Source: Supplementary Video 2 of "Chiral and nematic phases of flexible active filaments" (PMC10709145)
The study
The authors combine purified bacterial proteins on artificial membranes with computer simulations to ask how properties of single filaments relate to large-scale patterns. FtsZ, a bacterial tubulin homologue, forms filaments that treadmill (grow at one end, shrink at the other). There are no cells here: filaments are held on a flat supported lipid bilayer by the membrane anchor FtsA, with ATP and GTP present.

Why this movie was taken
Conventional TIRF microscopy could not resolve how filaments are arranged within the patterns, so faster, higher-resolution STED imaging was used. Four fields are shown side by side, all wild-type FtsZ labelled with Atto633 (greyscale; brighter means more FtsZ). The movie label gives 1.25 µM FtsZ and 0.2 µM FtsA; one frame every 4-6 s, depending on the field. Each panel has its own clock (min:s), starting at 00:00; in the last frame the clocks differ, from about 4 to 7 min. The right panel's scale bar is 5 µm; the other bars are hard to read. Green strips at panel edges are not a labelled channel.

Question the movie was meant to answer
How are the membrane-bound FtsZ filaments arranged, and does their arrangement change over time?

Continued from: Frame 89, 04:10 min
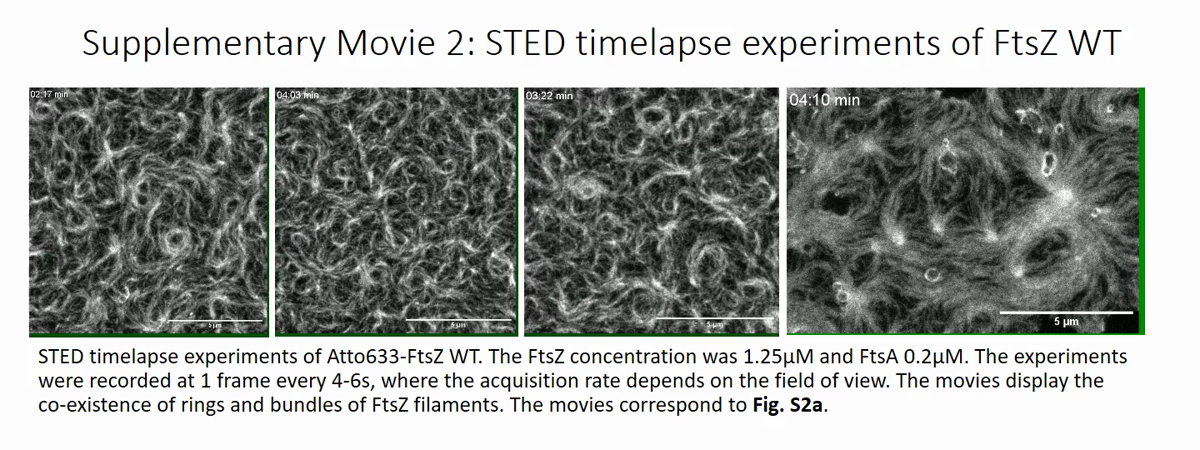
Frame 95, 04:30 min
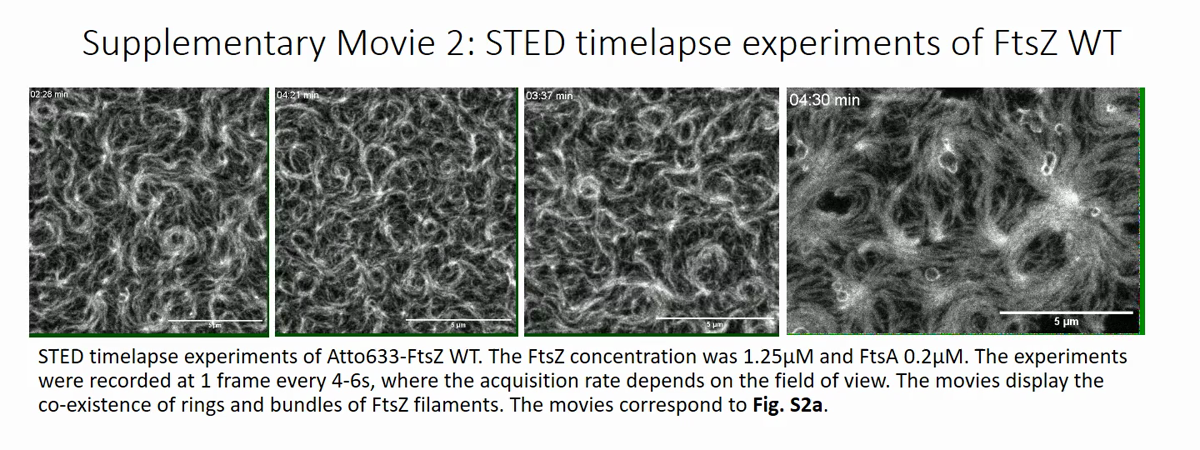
FtsZ bends one of its tapered bundles into the broad stream in the right field, supporting the idea that filaments meeting the stream can turn and align with it. The leftmost bundle straightens by 4:20 with its bright tip still at the stream's edge. By 4:30 the tip has become a hook running along the stream and meets a short bright streak that had formed beside it. Probably, treadmilling filaments stalled there until enough turned the same way, though new filaments growing from the tip could look similar. The middle tip dims and edges about 0.3 µm farther toward the stream, while the right one broadens into a thick, curved band. The tip on the vortex's flank fades.

The star-like focus persists for these 20 s beside an open vortex core, and the small upper-left star sharpens, then shrinks.

In the first field, over 11 s, the long-lived ring loses sharpness and tight concentric strands but keeps its core and its place, so it loosens without opening. In the third, over 15 s, the compact swirl at left clears into a small ring, while the lower-right ring keeps its concentric strands.

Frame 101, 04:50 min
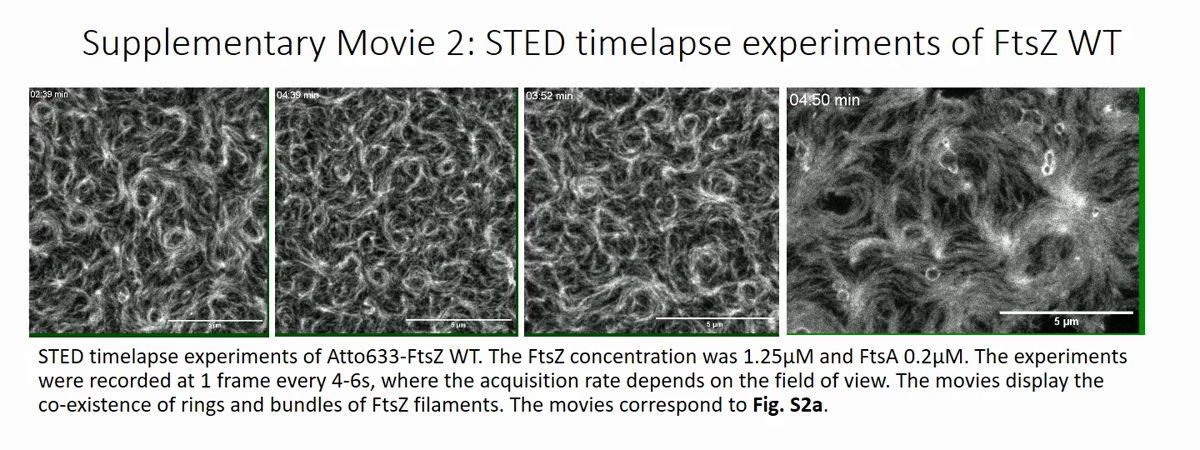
FtsZ does not keep its bent bundle aligned with the broad stream in the right field, so the merging I described at 4:30 was incomplete. By 4:40 the hooked tip has curled into a small swirl, which is a compact ring by 4:50. The short streak beside it first lengthens and thickens, then bends into a broad arc. Probably, curved filaments that turned at the stream's edge kept turning instead of joining it, though new filaments growing there could give the same shapes.

The middle tip, by contrast, pushes about 0.7 µm into the stream in 20 s, rounding and then sharpening. That is about 35 nm/s, within the treadmilling range, so the stream slows or turns filaments without always stopping them. The right tip settles at the vortex's edge and becomes star-like. Another bright tip gathers below the irregular loop by 4:40 and is sharper by 4:50, while the small upper-left star gives way to a linear bundle, so foci again form and dissolve locally. Strands partly refill the right-hand vortex's core, and the main focus broadens.

In the third field, over 15 s, the ring at left persists while the lower-right one loses definition.

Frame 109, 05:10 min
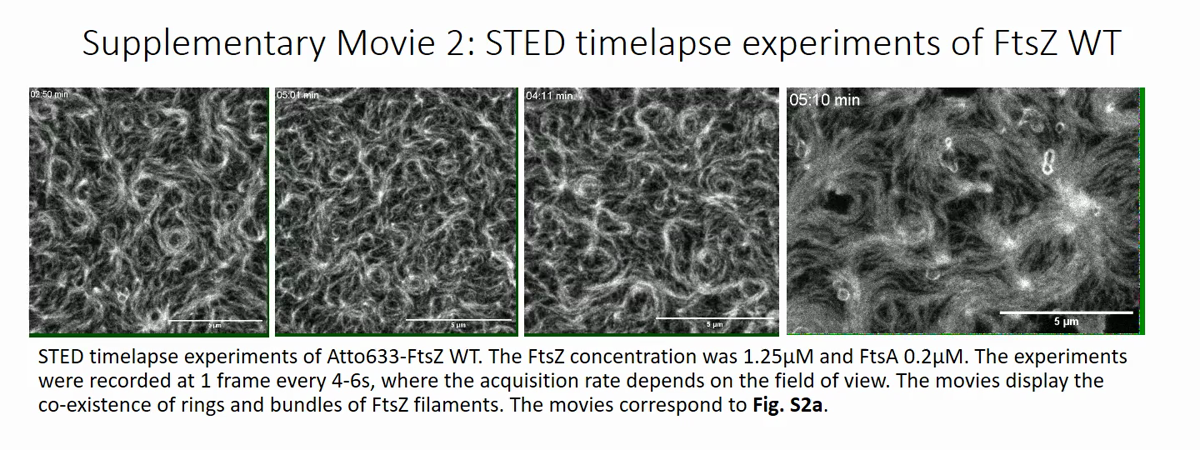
FtsZ extends one bright tip into a sparse gap in the right field, the clearest directional advance so far. The tip below the irregular loop stretches into a tapered wedge by 5:00 and a short, bright bundle by 5:10, its end moving roughly 0.9 µm in 20 s. About 45 nm/s fits single-filament treadmilling measured in FtsZ–FtsA reconstitutions (about 50 nm/s, PMC6917738), probably by aligned filaments with their growing ends forward, though recruitment of filaments there could contribute.

Nearby, the compact ring loses its clear outline to irregular bright strands by 5:00, then a larger, multi-stranded swirl occupies its place by 5:10. The broad arc beside it gives way to a smoother band leading into this swirl, suggesting that filaments joining the curved path enlarged it. The middle tip spreads along the stream, the star at the vortex's left edge persists, and a lower focus on its flank sharpens with clear radiating strands by 5:10. The main focus keeps drifting toward the small fixed loop beside it.

In the first field, over 11 s, the long-lived ring stays in place with its core; in the third, over 19 s, the lower-right ring regains a small, defined core, so its loss of definition was temporary.

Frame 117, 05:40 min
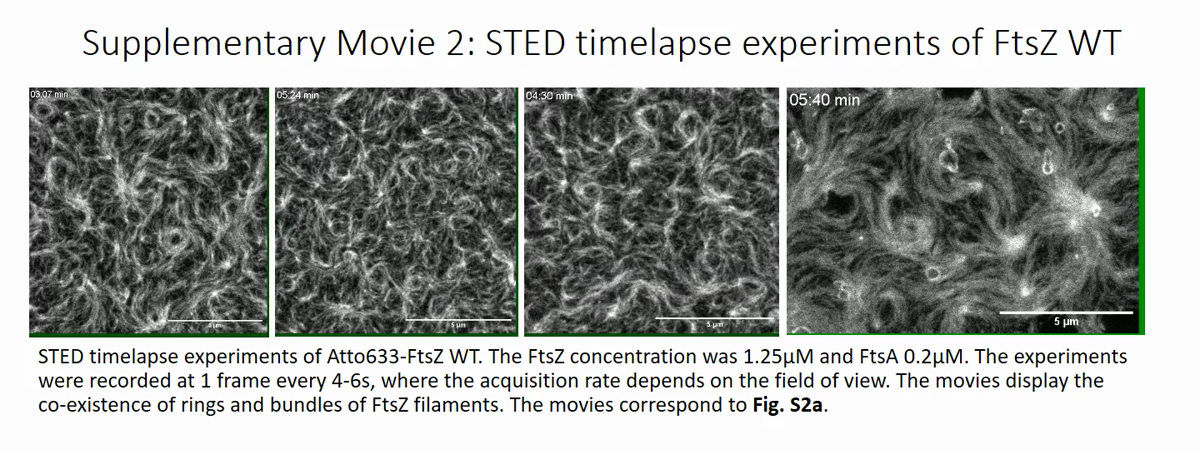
FtsZ redirects the bright bundle below the irregular loop, so its advance into the sparse gap did not continue straight. In the right field the bundle thins by 5:20 and its end curves toward the focus on the vortex's left flank. By 5:40 a broad curved band links the two regions, while other strands wrap around the irregular loop. The bend appears almost 0.9 µm beyond the earlier tip within 10 s, about twice the previous pace. Treadmilling alone is therefore a weaker explanation than I suggested; filaments probably also aligned with, or were recruited to, strands already crossing the gap.

The main focus, which has crept steadily sideways, comes to rest against the small fixed loop by 5:20–5:40. A loop coated with FtsZ may hold filaments there, or the meeting may be chance.

The swirl nearby tightens into a concentric ring around a small core by 5:30, then loosens as strands enter that core. A smaller ring beside it lasts only briefly, and the middle tip fades into the stream. Both flank foci persist.

In the first field, the long-lived ring sharpens over 17 s while bundles beside it converge into a star-like focus; in the third, over 19 s, the lower-right ring loses definition again.

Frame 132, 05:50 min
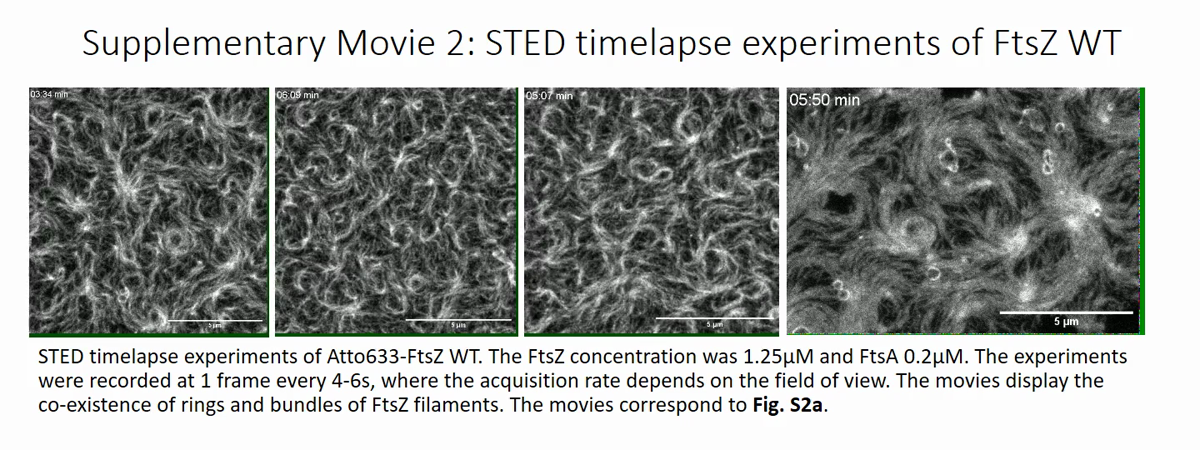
FtsZ keeps, opens and builds rings within a few micrometres of each other in the third field over 37 s, so local encounters, not the field's overall state, probably decide each ring's fate. The hook near the top stays in place and ends as a clear ring, while the arch beside it kinks and unravels. Concentric strands at right first tighten around a core, then become nearly parallel bundles by 4:56, just as a new ring closes to their left and later elongates. The lower-right ring regains a lasting core. At 40 nm/s, a filament end would cover under half the circumference of a roughly 1 µm ring in 37 s, so persistence alone does not prove circulation.

The arched bundle at the bottom spreads into a broad sheaf, so my view that these fields lack broad bands needs softening.

In the first field, a ring and a star-like focus survive 27 s. In the right field, the swirl regains a round core and the vortex's left-flank focus broadens. The largest loop, about 0.9 µm wide near 2:30, is now a narrow figure of eight under 0.5 µm across, and the paired loops at lower left are unchanged. Slow narrowing with a persistent outline favours deformable, FtsZ-coated membrane.

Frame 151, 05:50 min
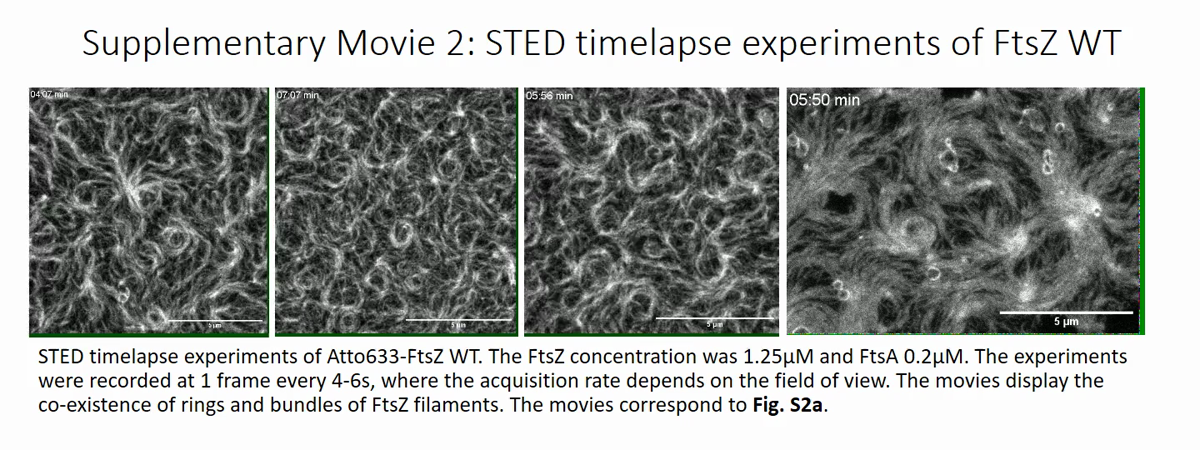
FtsZ sustains a ring and a radiating focus side by side in the first field over 33 s, so distinct arrangements coexist under the same conditions. The focus becomes clearer, with longer tapered bundles fanning mainly to one side of a compact bright centre, while the nearby ring keeps its concentric strands. This ring has held its place since 0:00 on that field's clock, more than four minutes, whereas the field's finest strands lose half their likeness in about 10–15 s. Its texture also tends to shift anticlockwise in this view from one image to the next, as expected if continually renewed filaments circulate one way. That matches the one-way rotation of FtsZ rings tethered by other means, about 34 nm/s (PMC5979038), although the actual sense depends on how the image is oriented.

In the third field, over 49 s, the sheaf at the bottom curls within 23 s around a core that then persists, probably because aligned, curved filaments close on themselves. The paired rings above are lost by 5:22, the top ring broadens into a looser swirl, and the lower-right ring tightens, then opens into arcs. The second field keeps a small ring for about 40 s as surrounding bundles reroute. The right field's recording has ended, so its unchanged pattern does not indicate arrest.

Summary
FtsZ polymerises with GTP into polar, curved filaments, which FtsA tethers to the bilayer. From other work, hydrolysis drives treadmilling: filaments advance by gaining subunits at one end and losing them at the other, at about 15–50 nm/s (PMC11473364). Filaments that meet probably align, turn or stall, so local encounters build and dismantle larger arrangements.

FtsZ already covers the membrane at 00:00. In the three left fields, thin bundles reroute within tens of seconds while many rings open and close, yet one ring in the first field lasts the whole 4:07. In the right field, a large vortex forms around a sparse core by 0:20–0:30, repeatedly fills and clears, and exchanges strands with neighbouring bands. A broad stream consolidates by 1:30. Two bright foci converge between 2:20 and 3:00 and fuse by 3:20 into a star-like focus, which is drawn into a band at 3:40, is back by 4:10, and then creeps to a fixed loop by about 5:30. Tapered bundles advance tip-first to the stream's edge, and one curls into a ring by 4:50. Turnover continues to each recording's end, without a shared final pattern.

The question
FtsZ filaments form curved bundles, rings, concentric swirls, broad bands and star-like foci that coexist and interconvert. Arrangement changes continually, and fine structure changes faster than coarse. Strand-scale detail loses half its likeness in about 10–18 s. Micrometre-scale pattern takes about 40–60 s in the left fields and nearly 2 min in the right. Mean FtsZ signal changes by about a tenth or less in each field, so the changes are mostly reorganisation rather than accumulation.

The movie answers partly. Coexistence is clear at 00:00 and in the last frame, and reorganisation is clear in the right field at 1:30, 3:00, 4:50 and 5:50. Local alignment rises modestly in the first and third fields, but not clearly in the second or right, so there is no general trend. Filament polarity and subunit turnover are unresolved; each strand may contain several filaments, and assembly age at clock zero is unknown. The right panel's clock steps 10 s per image although the label gives 4–6 s, so its speeds could be underestimated.

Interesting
1. FtsZ forms aster-like foci that travel (right field 2:20–5:50; first field 4:07). They creep at about 10–20 nm/s, while membrane loops beside them stay still. Filaments may jam head-on and be renewed on one side, or grow outward from a shared site. The movement is clear; the cause is uncertain. Single-molecule imaging of FtsZ turnover could reveal polarity, and GTPase-slowed mutants could test whether treadmilling is needed.

2. FtsZ leaves one dark, sharp-edged patch in the right field, present at 0:00 and still there at 5:50. It stays about 0.4–0.55 µm² and within 0.2 µm of one place while bands bend around it; no other gap is as empty or lasting in the area compared. A bilayer defect that excludes filaments is the likeliest reading, with moderate confidence. A lipid dye, with photobleaching recovery, would test it.

3. FtsZ keeps a ring in one place in the first field from 0:00 to 4:07, loosening near 0:20 and again near 2:30 without being lost. Its texture shifts anticlockwise in this view more often than at random positions, so one-way circulation of renewed filaments is plausible. Persistence alone would not show this, because rings of a GTPase-impaired FtsZ are also about 1 µm across but static (PMC7320174). An underlying membrane feature could also hold the ring. Faster imaging of single filaments, alongside a lipid dye, would separate these.

